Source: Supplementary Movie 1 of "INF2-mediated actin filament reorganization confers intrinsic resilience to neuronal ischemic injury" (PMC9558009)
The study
The authors use cultured rat hippocampal neurons and mouse models of stroke to ask how the neuronal actin cytoskeleton responds to ischemia-like stress, including strong activation of NMDA-type glutamate receptors.

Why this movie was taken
It follows one living neuron before and during bath-applied NMDA (50 µM is the paper's usual dose; the movie's own description does not give it). The neuron was cultured for three weeks and transfected with Lifeact-mRFP, a red fluorescent probe that binds filamentous actin, one day before NMDA was added. It is a single panel in greyscale; brighter means more probe signal. Spinning disk confocal with a super-resolution module, 60X water objective; images denoised and deconvolved. One frame every 30 s, with a printed clock (min:sec) from 00:00 to 24:00. The word NMDA is printed at the bottom to mark the treatment; it is absent in the first frame and present in the last. No scale bar is visible in the frames shown.

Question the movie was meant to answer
Does the distribution of filamentous actin in the soma, dendrite shafts and dendritic spines change after NMDA is added, and if so when and where?

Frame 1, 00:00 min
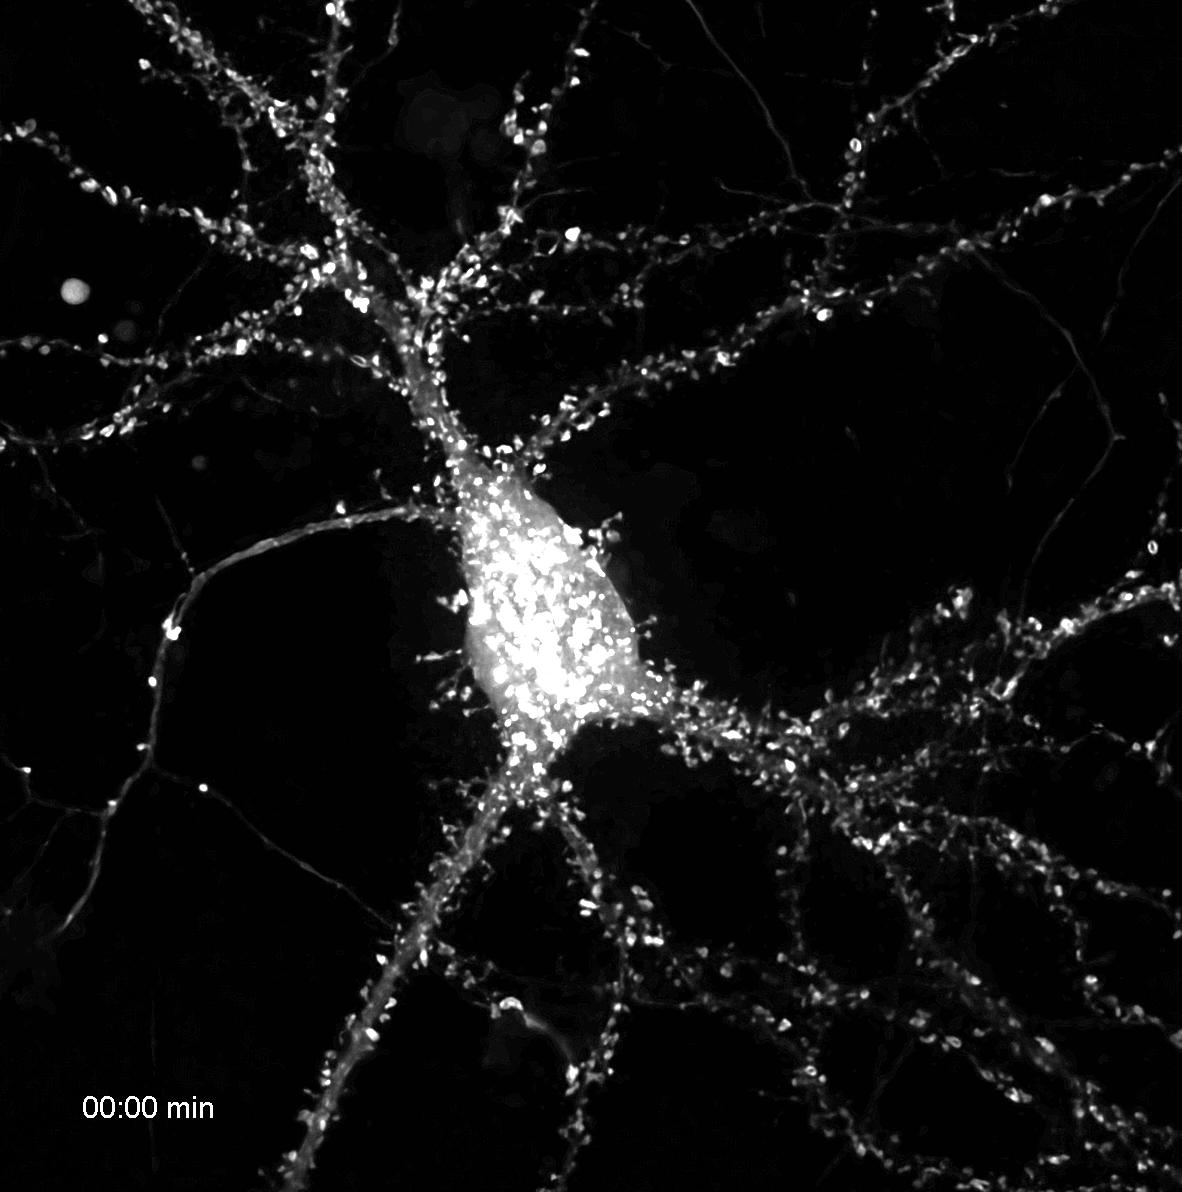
This mature hippocampal neuron keeps most of its filamentous actin where it receives excitatory input. Lifeact-mRFP is concentrated in the dendritic spines, small protrusions that each typically hold one glutamatergic synapse, and they stud nearly every dendrite. In other work a dynamic pool of spine filaments turns over within about a minute and a stable pool in about 17 minutes (PMC4122166), together supporting head shape and helping to anchor receptors, while the shafts, built mainly around microtubules, carry a sparser cortical and periodic actin lattice. Here the shafts are accordingly dim between bright spine heads. A slender, nearly spine-free process leaving the soma, finely speckled with actin and branching into thin fibres with scattered bright spots, is probably the axon.

The soma carries dense actin-rich puncta over a diffuse haze. Some are probably somatic spines or cortical patches, but cell thickness, unbound probe and display saturation make soma and dendrites hard to compare by brightness.

NMDA has not been added, so this is the baseline: the spines are intact, the dendrites show no beading, and the soma has a smooth outline, all signs of a healthy cell. NMDA will open calcium-permeable receptors at and outside synapses, mimicking the glutamate overload of ischemia. Calcium can drive actin severing, disassembly or new assembly, so the test is whether filaments leave spines and build up in shafts or soma.

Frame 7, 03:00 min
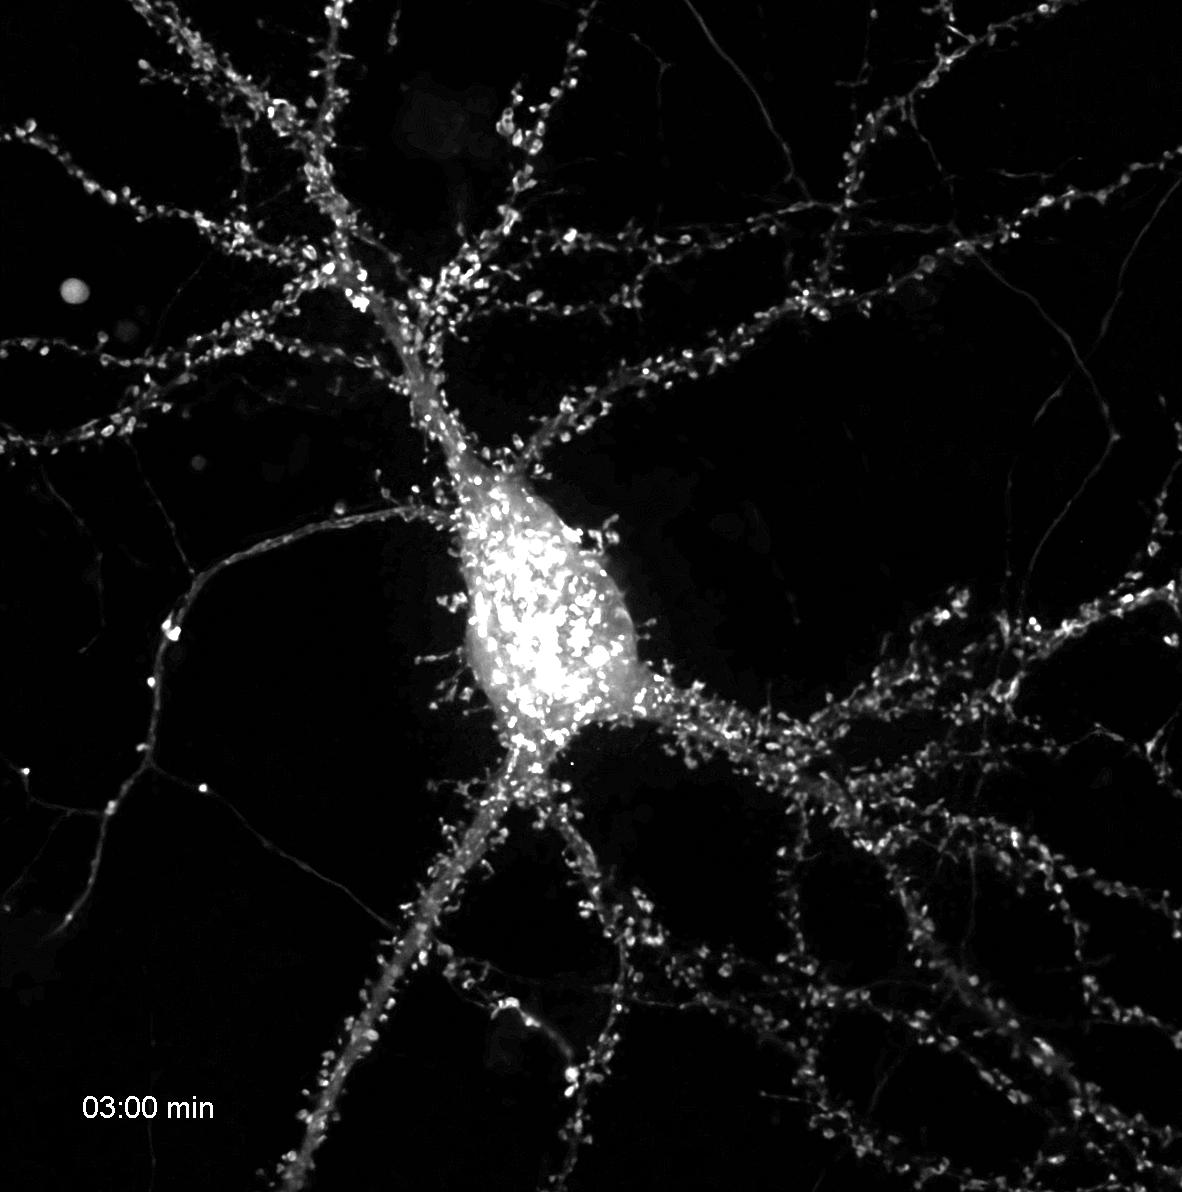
The neuron is still at rest, with no NMDA label yet, and it keeps its actin in the same places: spines remain the brightest parts of the dendrites, shafts stay dim between them, and the soma keeps its dense puncta and smooth outline. Individual spine heads flicker in brightness and outline from one frame to the next while most stay in position. This fits spine actin as known from other work, where filaments continually polymerise and disassemble under a fairly stable synapse, so a constant pool does not mean static filaments.

Some spine heads look slightly dimmer by three minutes, including a very bright one on an upper dendrite, but shafts and soma show no matching gain. Local turnover, mild bleaching or a small focus shift could explain this, and a focus shift could also make some thin fibres easier to see. This baseline sets the test: an NMDA effect must exceed this flicker and affect many spines together.

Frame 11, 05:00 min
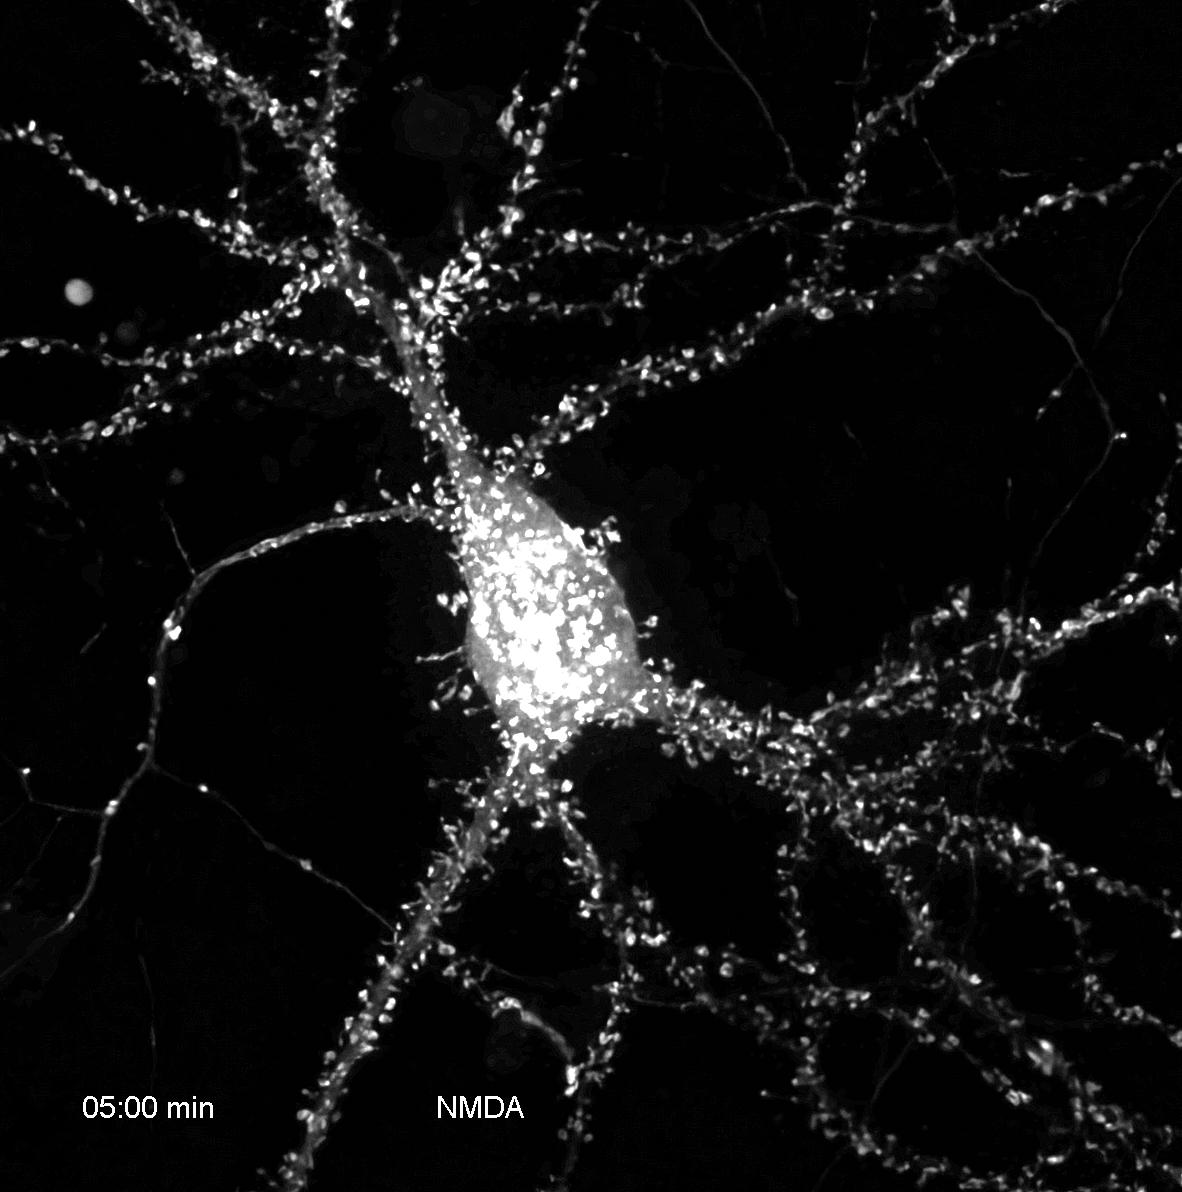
The neuron has just met NMDA, whose label appears between 4:30 and 5:00, but it has not yet redistributed its filamentous actin. Lifeact-mRFP still marks spines on every dendrite, with dim shafts between them, no beading and an unswollen soma, so there is no sign of spine actin collapsing or building up in the cell body.

Many spine heads look crisper and the presumed axon more speckled than 30 seconds before, but much of that contrast comes from the 4:30 view, which was soft everywhere: spine heads dipped and the axon's first stretch lost a speckle it carries at rest. Against 4:00 the spine heads are only about a tenth brighter. A brief calcium-driven rise in spine actin is possible, but a focal shift around drug addition explains most of the change.

NMDA receptors open in milliseconds once the drug arrives, so calcium is probably already entering. Mixing in the bath and downstream actin regulators, such as cofilin, could delay a visible response. One very bright spine head on the upper dendrite faded before the label appeared, so that change belongs to baseline turnover.

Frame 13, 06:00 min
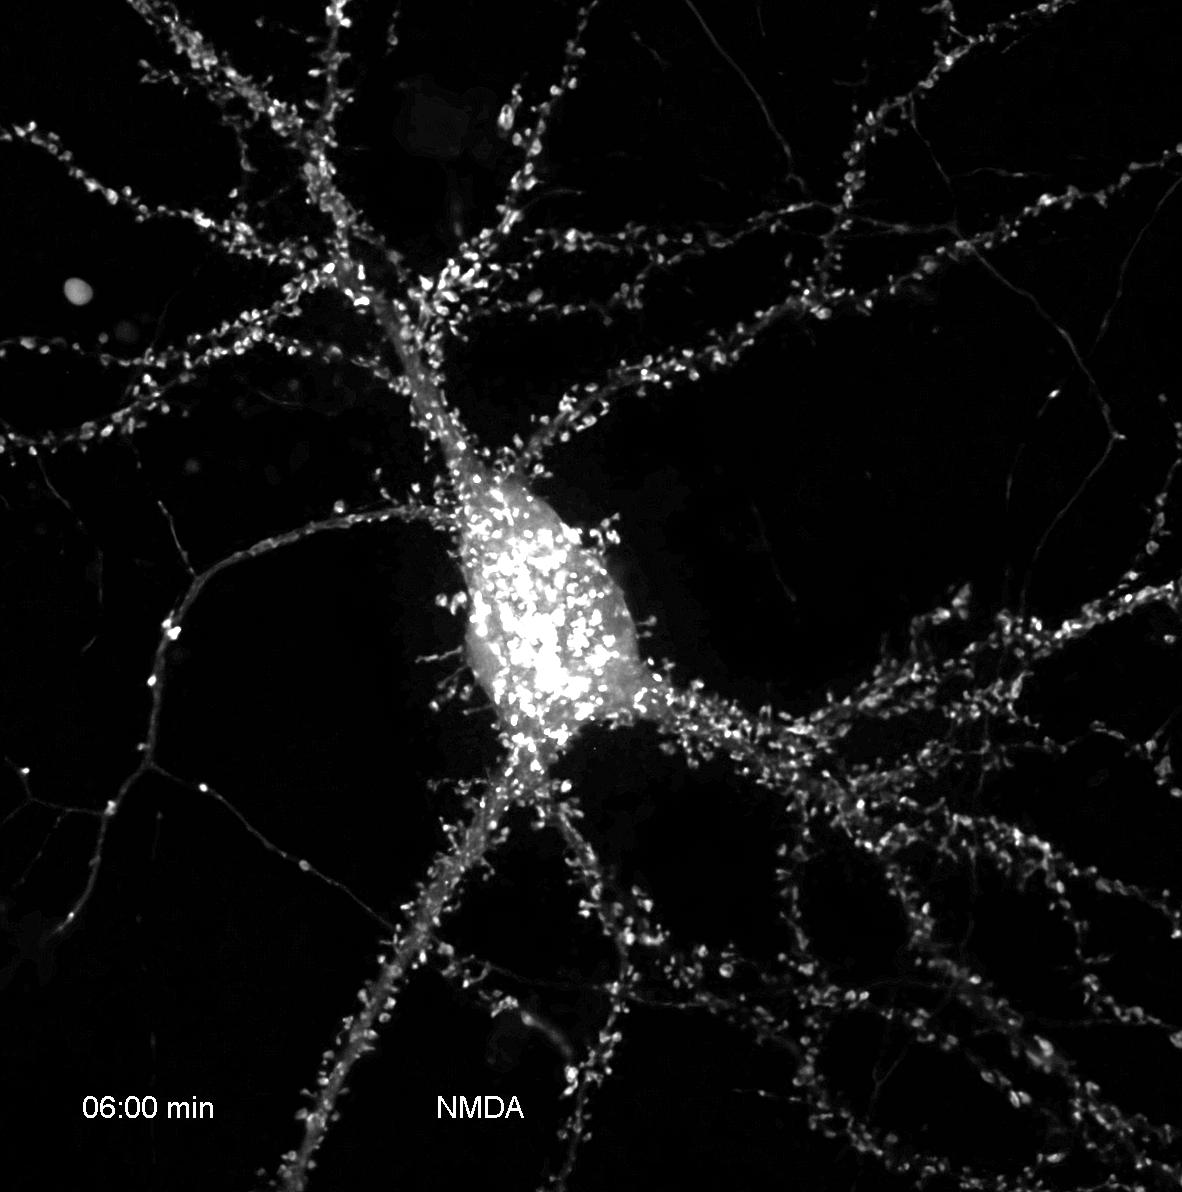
The neuron still holds its filamentous actin in its spines after at least a minute with NMDA. Lifeact-mRFP marks spine heads on every dendrite, most of them in their earlier positions, and the shafts neither bead nor fill in clearly. The soma keeps its dense puncta and smooth outline. Spine heads are slightly dimmer than at 5:00, but this only returns them to their level of 4:00, before the drug, so the crispness at 5:00 was brief and there is no lasting rise in spine actin and no loss.

The presumed axon's first stretch keeps its fine actin speckle, now less bright, as it did at rest.

In other work the dynamic pool of spine filaments turns over in under a minute (PMC4122166), so a complete block of assembly should already be emptying much of each spine. Assembly and disassembly are therefore probably still near balance, either because NMDA is still reaching effective levels or because calcium has yet to tip the actin regulators.

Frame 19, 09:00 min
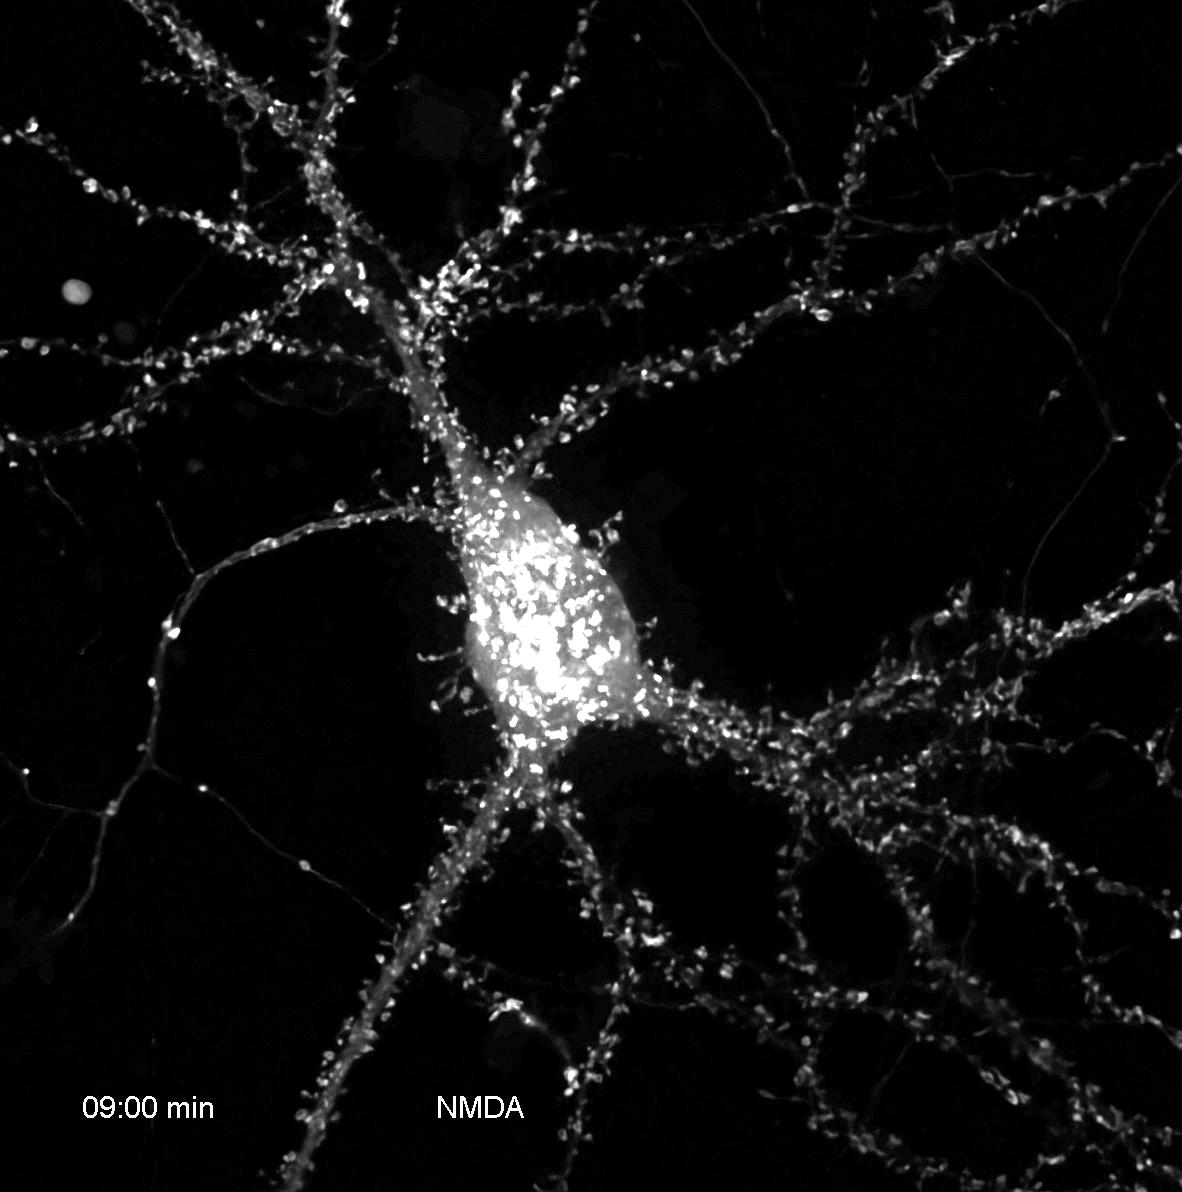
The neuron still keeps most of its dendritic filamentous actin in spines at least four minutes after NMDA was added. Lifeact-mRFP still marks heads along every dendrite, mostly in their earlier positions, and the shafts do not bead. Heads are on average about a tenth dimmer than at 6:00, and some on the upper-left branches look rounder or ring-like. Actin may be thinning at the centre of these heads, but deconvolution can also make rings, and the shafts gain nothing in return.

The soma keeps its outline while its puncta shift and seem to merge into coarser patches in places. Because many are saturated, this does not show that somatic actin has increased; the haze between them has dimmed slightly. The presumed axon's first stretch is still speckled as at rest, so its actin patches have not responded to NMDA.

The fast pool of spine filaments has had time to turn over several times, so assembly must still largely replace what is lost. If calcium is already altering actin regulators, it has not yet caused wholesale redistribution.

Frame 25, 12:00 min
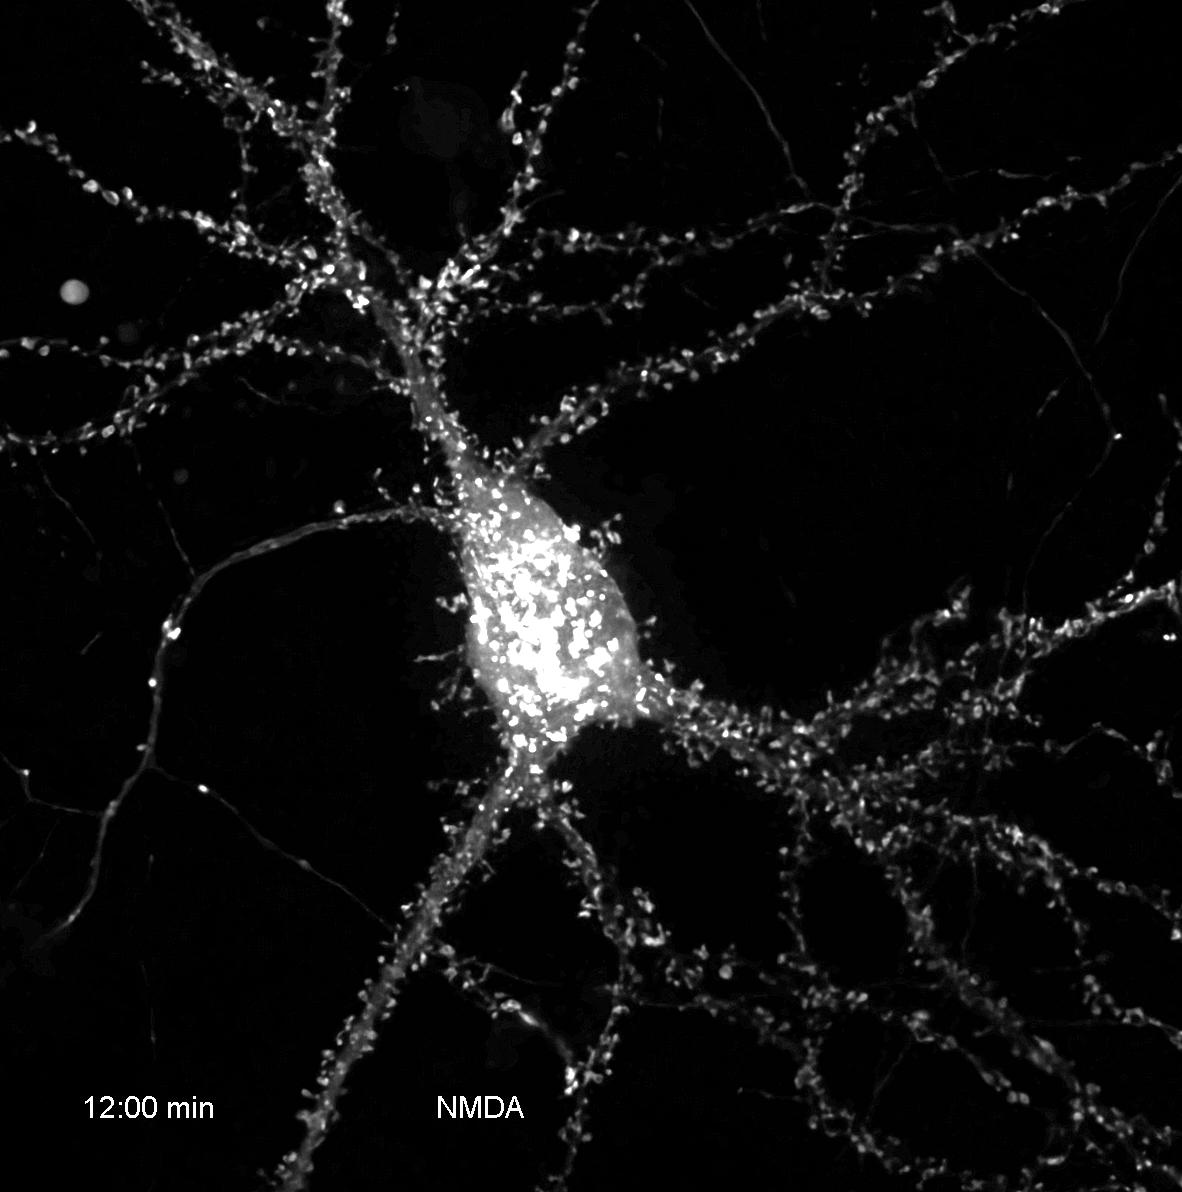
The neuron still keeps its filamentous actin in its spines at least seven minutes after NMDA was added. Lifeact-mRFP marks heads in mostly the same positions on every dendrite, without beading or a gain in the shafts, and the soma keeps its outline and dense puncta. Individual heads keep flickering and changing shape, so their actin is probably still being remodelled.

Many heads look a little dimmer than at 9:00, including some of the brightest on the upper-left branches. Since 4:00 the spine heads have lost about a tenth, and a round fluorescent body lying off the cell has dimmed as much, so bleaching or focus can account for most of this drift. No matching build-up appears elsewhere: the haze between the soma puncta, which is not saturated, has not brightened.

The presumed axon's first stretch remains speckled near the soma, so its actin is still in the resting pattern.

If NMDA receptors are passing calcium, the neuron is probably still buffering or clearing it well enough to keep spine actin assembly near balance; calcium itself is not measured here.

